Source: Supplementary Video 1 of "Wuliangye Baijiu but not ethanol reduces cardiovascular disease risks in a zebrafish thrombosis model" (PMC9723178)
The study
The authors use arachidonic acid (AA), meant to induce thrombus formation, in zebrafish embryos and compare pretreatment with aspirin, Wuliangye Baijiu (a Chinese distilled liquor) or plain ethanol, using imaging of blood, oxidative stress assays and gene expression.

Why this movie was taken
It is captioned as the control group, the reference for four treated groups; controls received 0.075% DMSO, the AA solvent. Embryos are about 3 days old. The line appears to be Tg(gata1:DsRed), in which blood cells carry red fluorescent DsRed. For flow videos, embryos were held in 1% low-melting agarose without anaesthesia. The frames are a screen recording: one whole embryo in a single panel, with file thumbnails at right. Thumbnail names begin with "AA", so the group rests on the caption and file order; the green thumbnails are not explained. Playback was slowed to 6 frames per second; many frames are repeats. No clock or scale bar.

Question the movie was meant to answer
Where are the red blood cells in an embryo without AA, and how do they move?

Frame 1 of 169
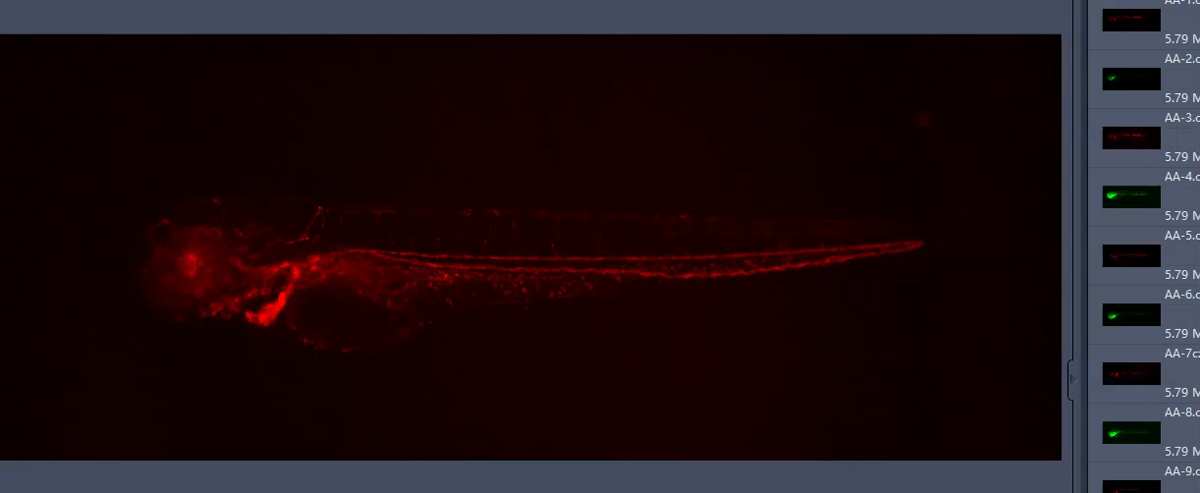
The system is the closed circulation of a roughly 3-day-old zebrafish embryo, seen through its red cells: the gata1 promoter drives DsRed in the erythroid lineage, so the signal maps blood rather than vessel walls. At this age the heart normally pumps blood through the arch arteries into the dorsal aorta. Blood loops back near the tail tip into the caudal and posterior cardinal veins, then returns through the common cardinal vein to the atrium. In other work, cyclooxygenase converts AA to thromboxane A2, which activates thrombocytes. Clotting can trap red cells in the tail veins and leave fewer reaching the heart; aspirin blocks that step. This embryo, captioned as a solvent control, should show the undisturbed distribution.

Here red cells fill the whole loop. They are densest in the heart region, between head and yolk, and in the venous inflow that probably descends to it. Two continuous parallel tracks, dorsal aorta and the vein beneath, run along the trunk and meet near the tail tip, with no obvious caudal clump. Fainter signal marks head and intersegmental vessels; the yolk is dark. Puncta behind the yolk could be blood in gut vessels or autofluorescence. The heart is therefore well supplied with red cells, but one frame cannot show beating or flow.

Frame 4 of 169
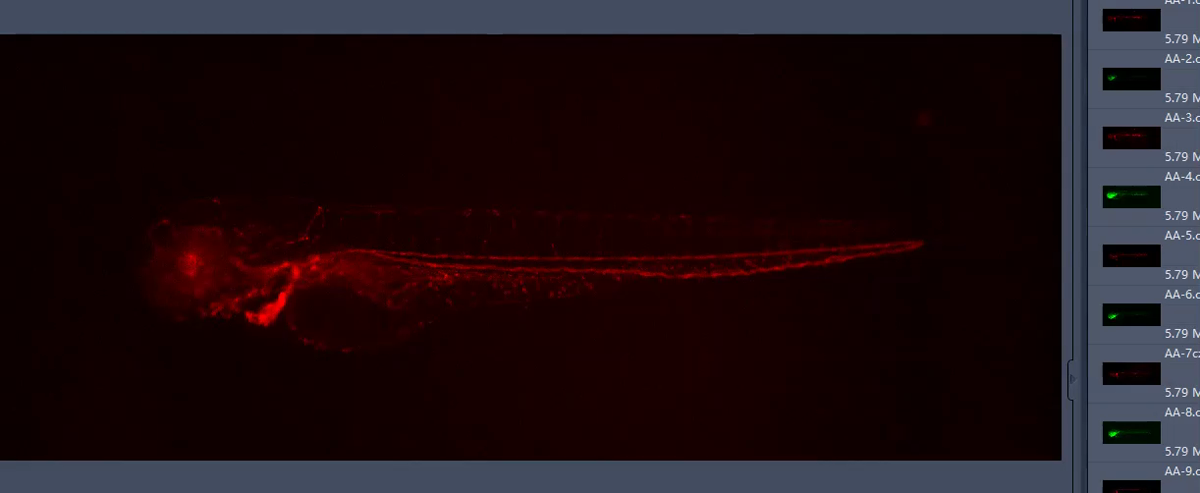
The red cells show no change in position: the blood in the heart region, the venous inflow, the aortic and venous tracks and the loop near the tail tip all match the previous view. This should not be read as stasis. The recording contains many repeated frames, and this one is probably a duplicate of the same instant, so it says nothing about whether the heart is beating or blood is flowing.

In other work, a 3-day zebrafish heart beats roughly two to three times per second, so truly new images should show the blood-filled chambers changing shape. Trapped blood would instead stay fixed while the heart kept moving. For now, only the distribution stands: red cells reach both the heart and the tail.

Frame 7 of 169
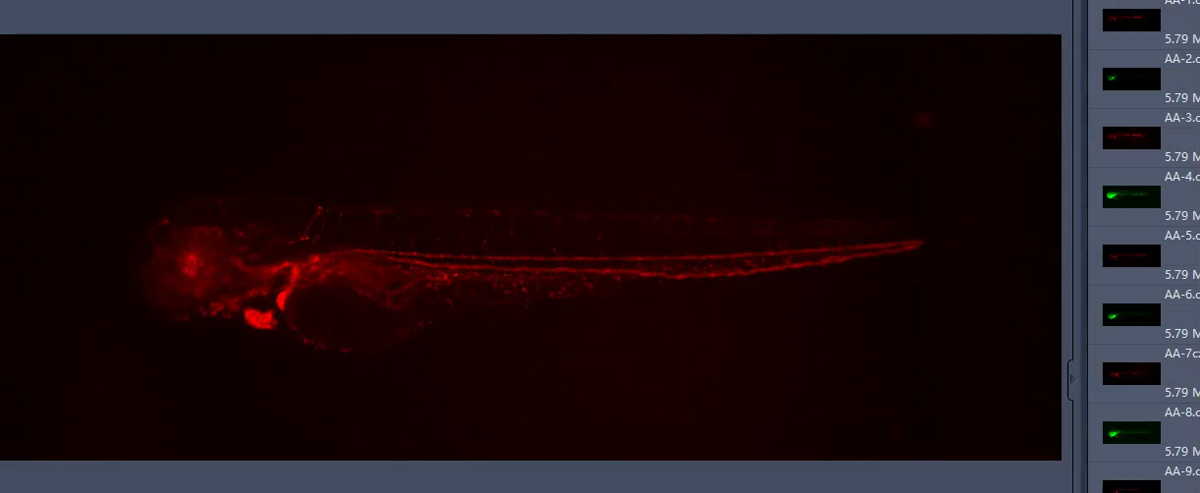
The heart is beating: its red cells have gone from one continuous stream, running from the venous inflow into the heart, to two separate pools. One is a compact, rounded mass at the ventral front of the heart region, and the other is held against the front edge of the yolk, with a dark gap between them. The likeliest reading is that the atrium has just contracted and emptied into the ventricle, while returning blood waits at the inflow. The earlier continuous stream would then be the atrium filling. The chamber walls are unlabelled, so this assignment is a guess.

The aortic and venous tracks stay filled to the tail tip, while fine spots along them and in the intersegmental vessels differ slightly, as expected if cells are moving through. Two instants cannot give flow direction or heart rate, but blood in the heart is clearly mobile rather than trapped.

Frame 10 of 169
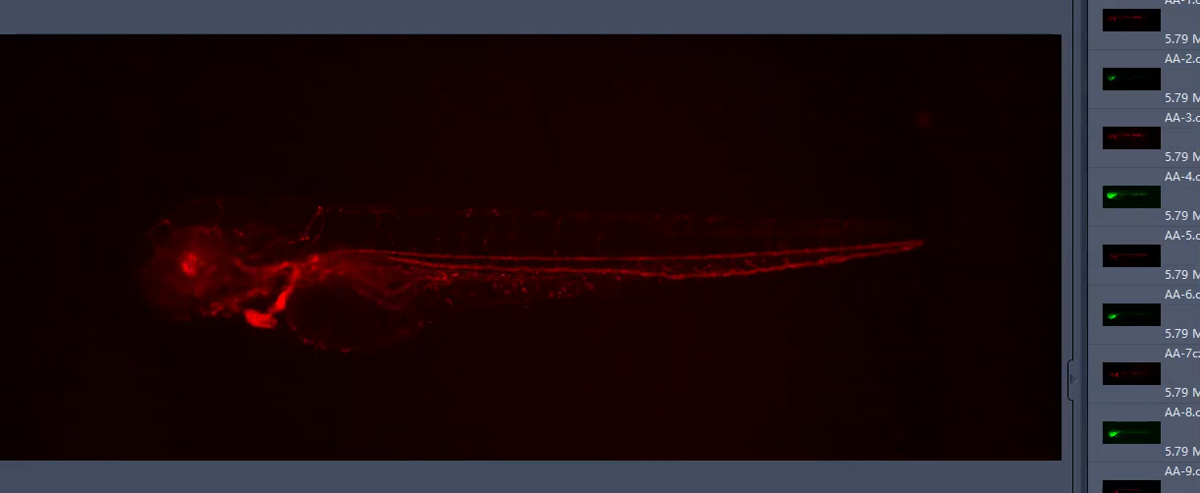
The heart has moved on to another phase of its cycle, and blood returning from the veins is probably refilling it. The red cells held against the yolk have shifted forward off its front edge, and their pool now tapers into a narrow bridge that reaches the ventral mass, closing the earlier gap. That mass is flatter, as if its chamber has changed volume or shape. If it is the ventricle, the bridge would be blood crossing the atrium and the flattening could be early ejection or just rotation of the beating heart; unlabelled walls leave this open.

The stream is again continuous, as in the first view, so separation and reconnection look like parts of one repeating beat, and no fixed plug blocks the inflow. The spot in the eye, probably hyaloid vessels behind the lens, looks slightly brighter, but one image cannot establish a pulse. The trunk vessels remain filled, with no tail clump.

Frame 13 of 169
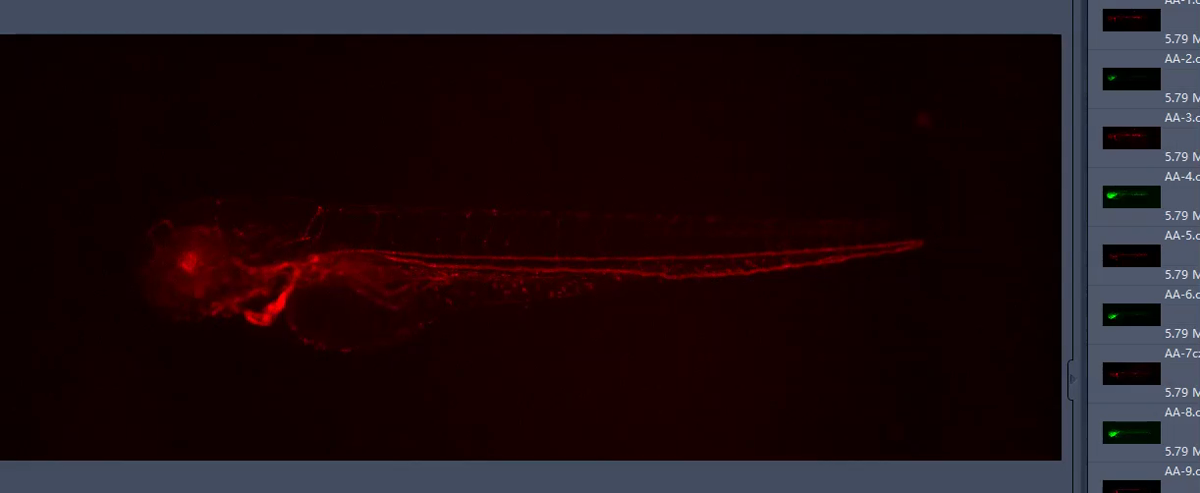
The ventricle has probably ejected much of its blood while the atrium fills behind it. The ventral mass of red cells, broad and blocky before, has shrunk to a thin, curved crescent, and the signal in its front part has halved. Meanwhile the narrow bridge has widened into a thick column continuous with the venous inflow along the front of the yolk. One pool shrinking as the other grows is what two chambers contracting in turn would produce. This favours ejection over simple rotation as the reason for the earlier flattening, although the heart may also have twisted and the walls remain unseen.

The arch vessels ahead of the heart do not brighten clearly, so the ejected cells cannot be followed into the arteries. The veins do show where blood is going: over the distinct views so far, the pattern of red cells in the caudal vein has stepped toward the head by roughly 0.6% of body length per new view. This is venous return, so the tail's blood is moving rather than trapped. The eye spot has dimmed again, which could be a pulse or flicker. In a thin vessel over the head, a faint streak has become a single spot, consistent with passing cells.

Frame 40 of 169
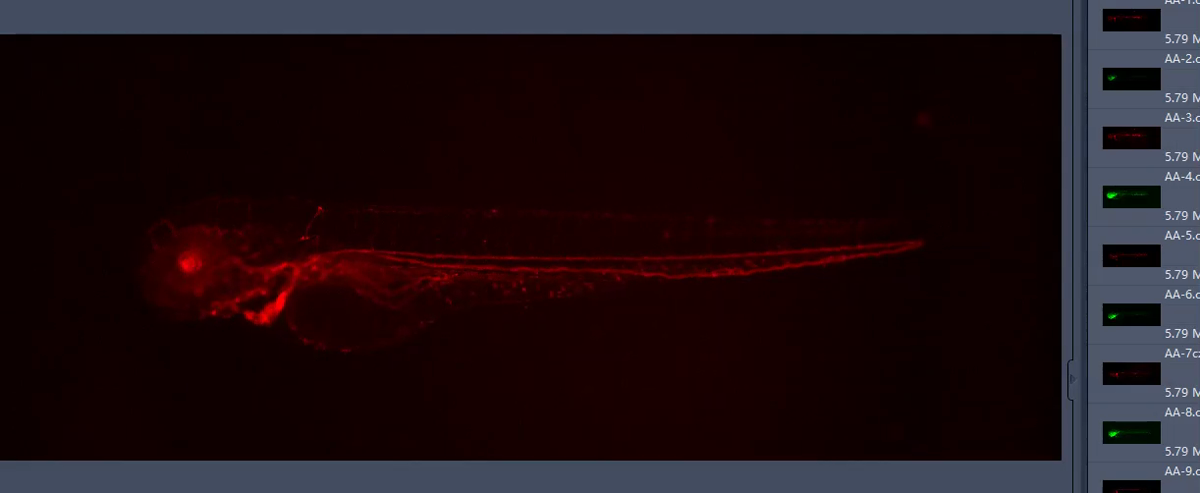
The heart keeps cycling without any lasting change in its blood supply. Over this interval the ventral pool filled and emptied twice: it was first joined to the blood along the yolk by a thin thread, then fully cut off from it, and it has now merged into the continuous stream again. The return of these arrangements supports alternating filling and emptying of two chambers, and argues against a fixed plug at the inflow. With no clock and many repeated frames, beats can be counted but not timed.

Red cells in the caudal vein keep moving toward the head, by roughly 1% of body length per new view, and no clump grows at the tail. The finest vessels vary more: the rear of two strands joining the dorsal vessel behind the head has lost most of its signal, and several intersegmental vessels are fainter. Red cells probably pass through such narrow vessels intermittently, though a small focus shift could also dim them. The front strand keeps bright spots at both ends, which could be lingering cells or vessel bends seen end-on.

The eye signal is now broader and has stayed bright as the heart changed phase, so the earlier dimming was probably not a simple heartbeat pulse.

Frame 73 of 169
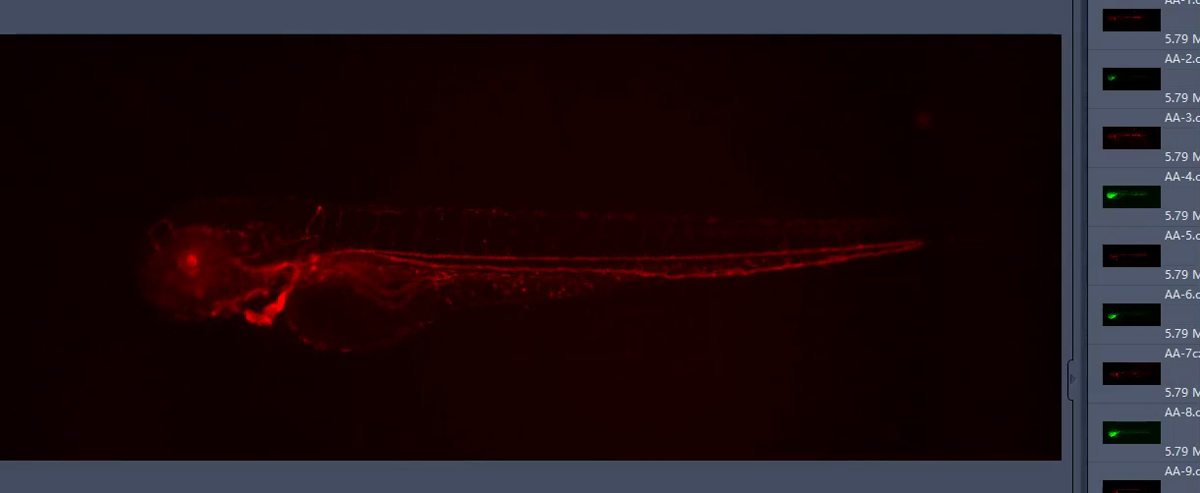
The heart has completed three more fillings, and the circulation behind it looks unchanged. Each time the compact ventral mass parted from the pool against the yolk, was bridged to it, thinned, and merged into the continuous column. The mass regained about the same signal each time. The constant order fits an organised atrium-to-ventricle beat. The vein's red cells still shift toward the head with each new view, while those in the aorta shift toward the tail, as a closed loop requires; the aortic shift is harder to resolve.

The narrow vessels are more informative. In the strand behind the head, a spot has left the lower end and is climbing slowly toward the dorsal vessel, so at least some of this signal is cells in transit. The cluster at the lower end has faded by about 40% in peak brightness but is still detectable in the same place. It may be a bend or junction where passing cells overlap. The upper spot persists. Several anterior intersegmental vessels are easier to see again, so their earlier dimming was not lasting blockage.

The eye signal has contracted to a compact spot, after rising and falling without following the heart's phase consistently. That suggests irregular cell passage or flicker. No clump grows in the tail.

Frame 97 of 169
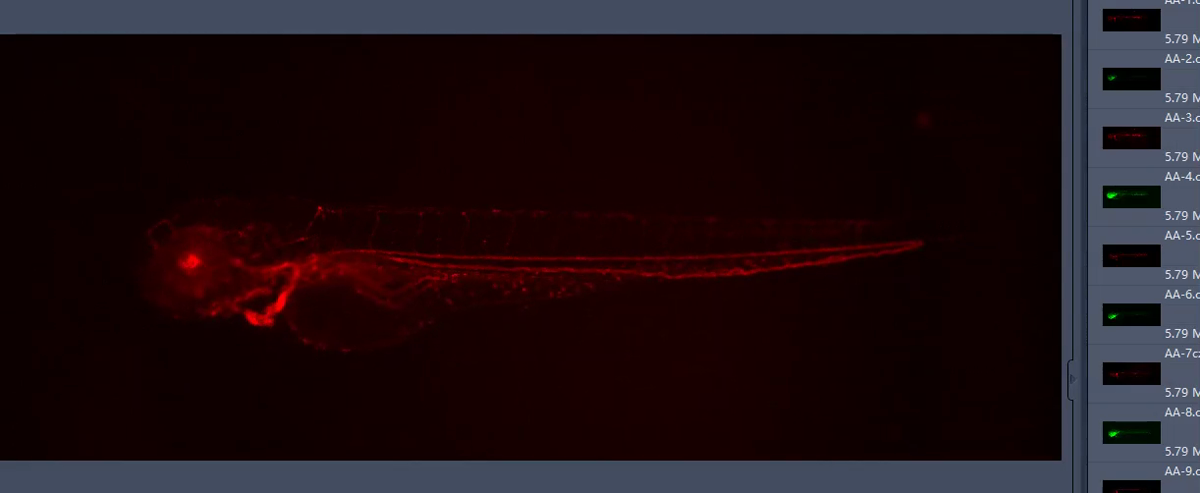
The heart is still receiving and passing on red cells, with no sign that its supply is declining. The ventral pool filled twice more, each time broad, compact and separate from the blood against the yolk, and has now flattened and rejoined it by a thick bridge. Its fullest signal stayed close to that of earlier beats. That matters for a control: if cells were being trapped in the tail veins, the heart pools should gradually become smaller or dimmer. The vein's pattern also keeps moving toward the head. Beat rate in real time and stroke volume remain unmeasurable.

In the fine vessels, the spot climbing the strand behind the head is now more than halfway to the dorsal vessel. It advances only about 0.1% of body length per new view, several times slower than blood in the vein, as expected where cells squeeze through a narrow vessel. Several anterior intersegmental branches show more signal, and the paired spots near the venous junction above the yolk have become less distinct. Both changes fit cells passing in irregular groups, although focus could contribute. The spot at the top of the strand still persists, so it is probably a vessel bend or a lingering cell; alone it is not evidence of a clot. The eye signal has broadened again without a lasting trend.

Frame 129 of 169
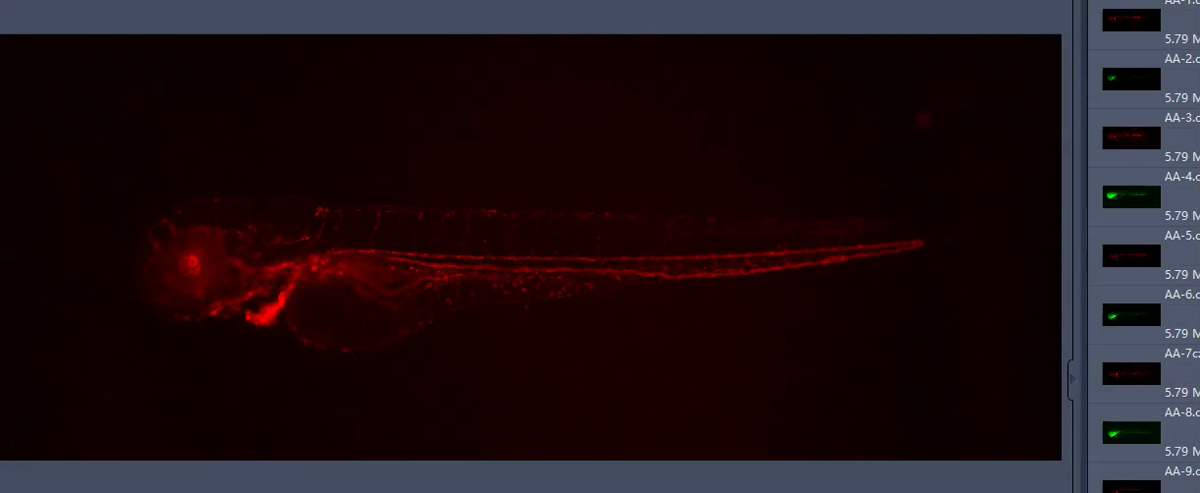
The heart's red-cell supply is holding steady. The ventral mass twice became compact, the second time still bridged to the blood along the yolk, and twice merged into a thick column, the second being the one seen now. The column is about as full as in earlier cycles. Red cells in the caudal vein still travel toward the head and no clump grows at the tail tip, so the solvent control shows no sign of blood being trapped there.

The small vessels add detail. The spot climbing the front strand behind the head came close to the top and is no longer separate, probably because it joined the cells already there. The bright signal at the top now resolves into several points, some along the dorsal vessel, which suggests cells moving through a junction rather than one fixed aggregate. The spots at the strand's lower end have brightened again in their old position and remain. A fixed position with changing brightness fits a bend or junction that cells pass repeatedly.

The eye signal nearly vanished and returned as a small ring with a bright centre, consistent with hyaloid vessels around the lens. The paired spots above the yolk are also clearer. The picture sharpens at the last moment, so the finest of these details should not be read as change.

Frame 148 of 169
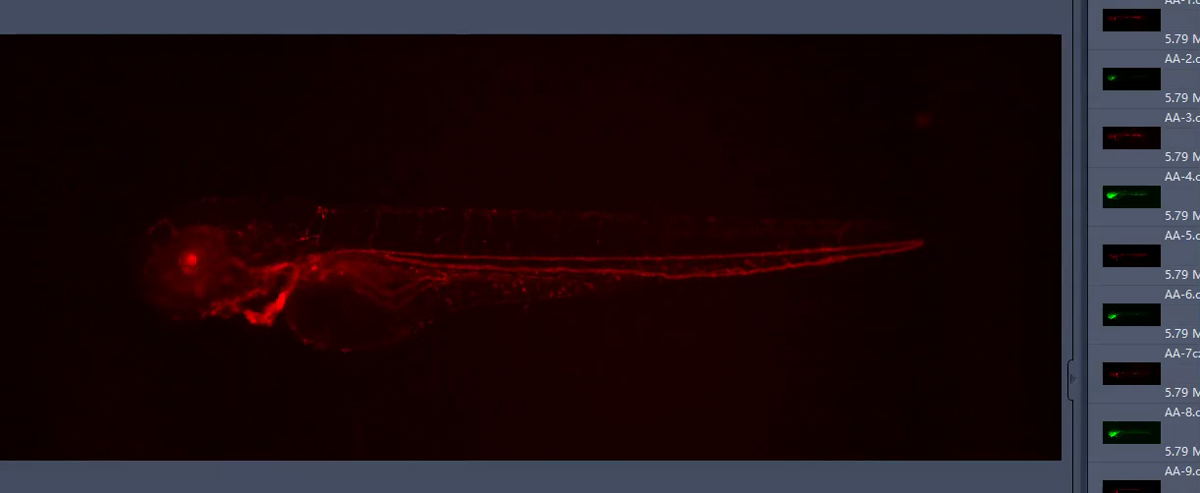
The heart has gone through two full beats, exchanging red cells between its two pools at about the same fullness as before. Twice the ventral mass became compact and broad as the blood along the yolk shrank to a short, separate segment. Twice it was then bridged and thinned to a curved crescent with the column behind it refilled, which is the arrangement seen now. The two fillings were as large as any earlier in the recording. The crescent is therefore a recurring phase, probably an emptied ventricle with a filling atrium, rather than a loss of blood.

Blood in the vein keeps moving toward the head and, less clearly, blood in the aorta toward the tail, with no growing clump at the tail tip. The control's red cells remain in circulation.

In the eye, the ring has become a solid bright spot that swelled and partly shrank again. The ring was therefore not a stable outline, and hyaloid blood remains only a probable source. Behind the head, a bright spot, probably one cell or a small group, has appeared at the top of the rear strand and begun to move down it, which fits cells passing through more than a fixed aggregate.

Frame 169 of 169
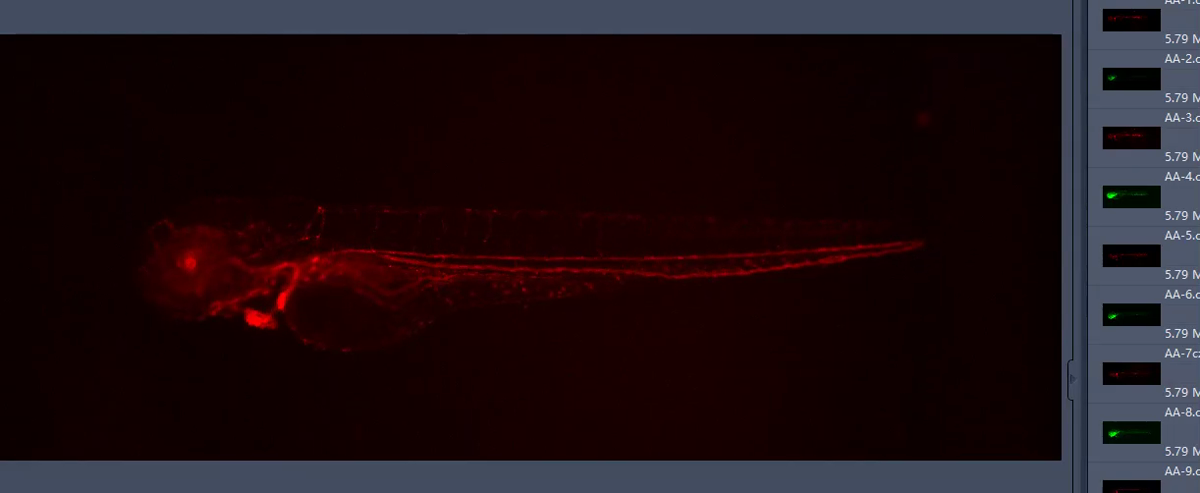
The heart ends the recording still passing red cells between two pools with no loss of supply. From the crescent, the blood filled a thick column, the ventral mass became compact, thinned and joined a thick column again, then became compact and separate. It is now flattening while the yolk-side pool thickens and the gap between them starts to close. The reciprocal change fits a probable ventricle beginning to eject as the atrium refills, though the walls are unseen.

Passing cells can now be followed in a small vessel. The bright spot in the rear strand behind the head has moved from near the top to the lower end, a distance of about 2.5% of body length. In the front strand, another spot climbed at the same time. The two strands therefore carry blood in opposite directions, probably as a small artery and vein joined at the dorsal vessel. The eye signal swelled, then shrank to a ring with a bright centre, so that outline does recur, as hyaloid vessels might produce.

For this solvent control, red cells occupy both heart and tail and stay mobile. Venous blood is still moving toward the head, and no clump has grown at the tail tip. Without a clock, speed and heart rate in real time remain unknown.

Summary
The embryo's heart keeps red cells circulating in a closed loop, and the erythroid DsRed signal shows both where those cells are and which way they go. They fill the heart region, the venous inflow along the front of the yolk, and the aorta and underlying vein as far as their junction near the tail tip. At frame 1 the heart's blood forms one continuous stream. It is split into two pools by frame 7, bridged at frame 10, and a thin ventral crescent with a thick column behind it at frame 13. This order repeats about 13 times, roughly once every three to four distinct views, and the ventral pool regains similar fullness to the end. The ventral pool and the column rise and fall in opposition, so they are most likely ventricle and atrium, although their walls are unlabelled. Venous red cells move toward the head throughout. Aortic cells shift toward the tail. No clump grows in the tail.

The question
The movie answers most of the question. Location is clear: red cells occupy the heart, the main trunk vessels to the tail tip, and more sparsely the head and intersegmental vessels (frames 1, 40, 129 and 169). Movement is clear in the heart (frames 1, 7, 10, 13 and 169) and in the vein, whose pattern steps toward the head in every part of the recording: by about 0.6 to 0.8% of body length per new view in the tail and about twice that in the front of the trunk. Tailward flow in the aorta is less certain. It is best resolved while the ventral pool refills and is lost while that pool empties, probably because ejection moves the cells too fast to follow; venous steps hardly change with the beat. Real speed and heart rate are unknown, because there is no clock or scale and many frames repeat. One embryo cannot show a treatment effect, and its control status rests on the caption.

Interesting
Two strands behind the head carry cells in opposite directions. A spot climbs the front strand from about frame 49 to 112, and another descends the rear strand from about frame 145 to 169. They are probably a small artery and vein joined at the dorsal vessel. I am confident of the movement, less of the vessel identities. Intersegmental branches also fill and clear separately, as intermittent perfusion would produce, though focus could contribute. Fast confocal imaging with a kdrl:GFP vessel reporter would show whether vessels stay open while cells pass.

The eye signal changes between a broad spot and a ring with a bright centre, and nearly vanishes around frames 118 to 126, without consistently following the heart's phase. Irregular flow through hyaloid vessels, which other work finds on the lens by 2.5 days (PMC2169232), could explain this. Confidence is low, because lens optics or focus could do the same. Optical sections of the eye, recorded alongside the heartbeat, would test it.

Scattered puncta behind the yolk, below the vein, hold their positions throughout while blood moves past in the vein. They are therefore not free-flowing cells; resting blood cells or autofluorescence are more likely. I am confident that they are stationary, but not of their identity. Imaging non-transgenic siblings would separate these.

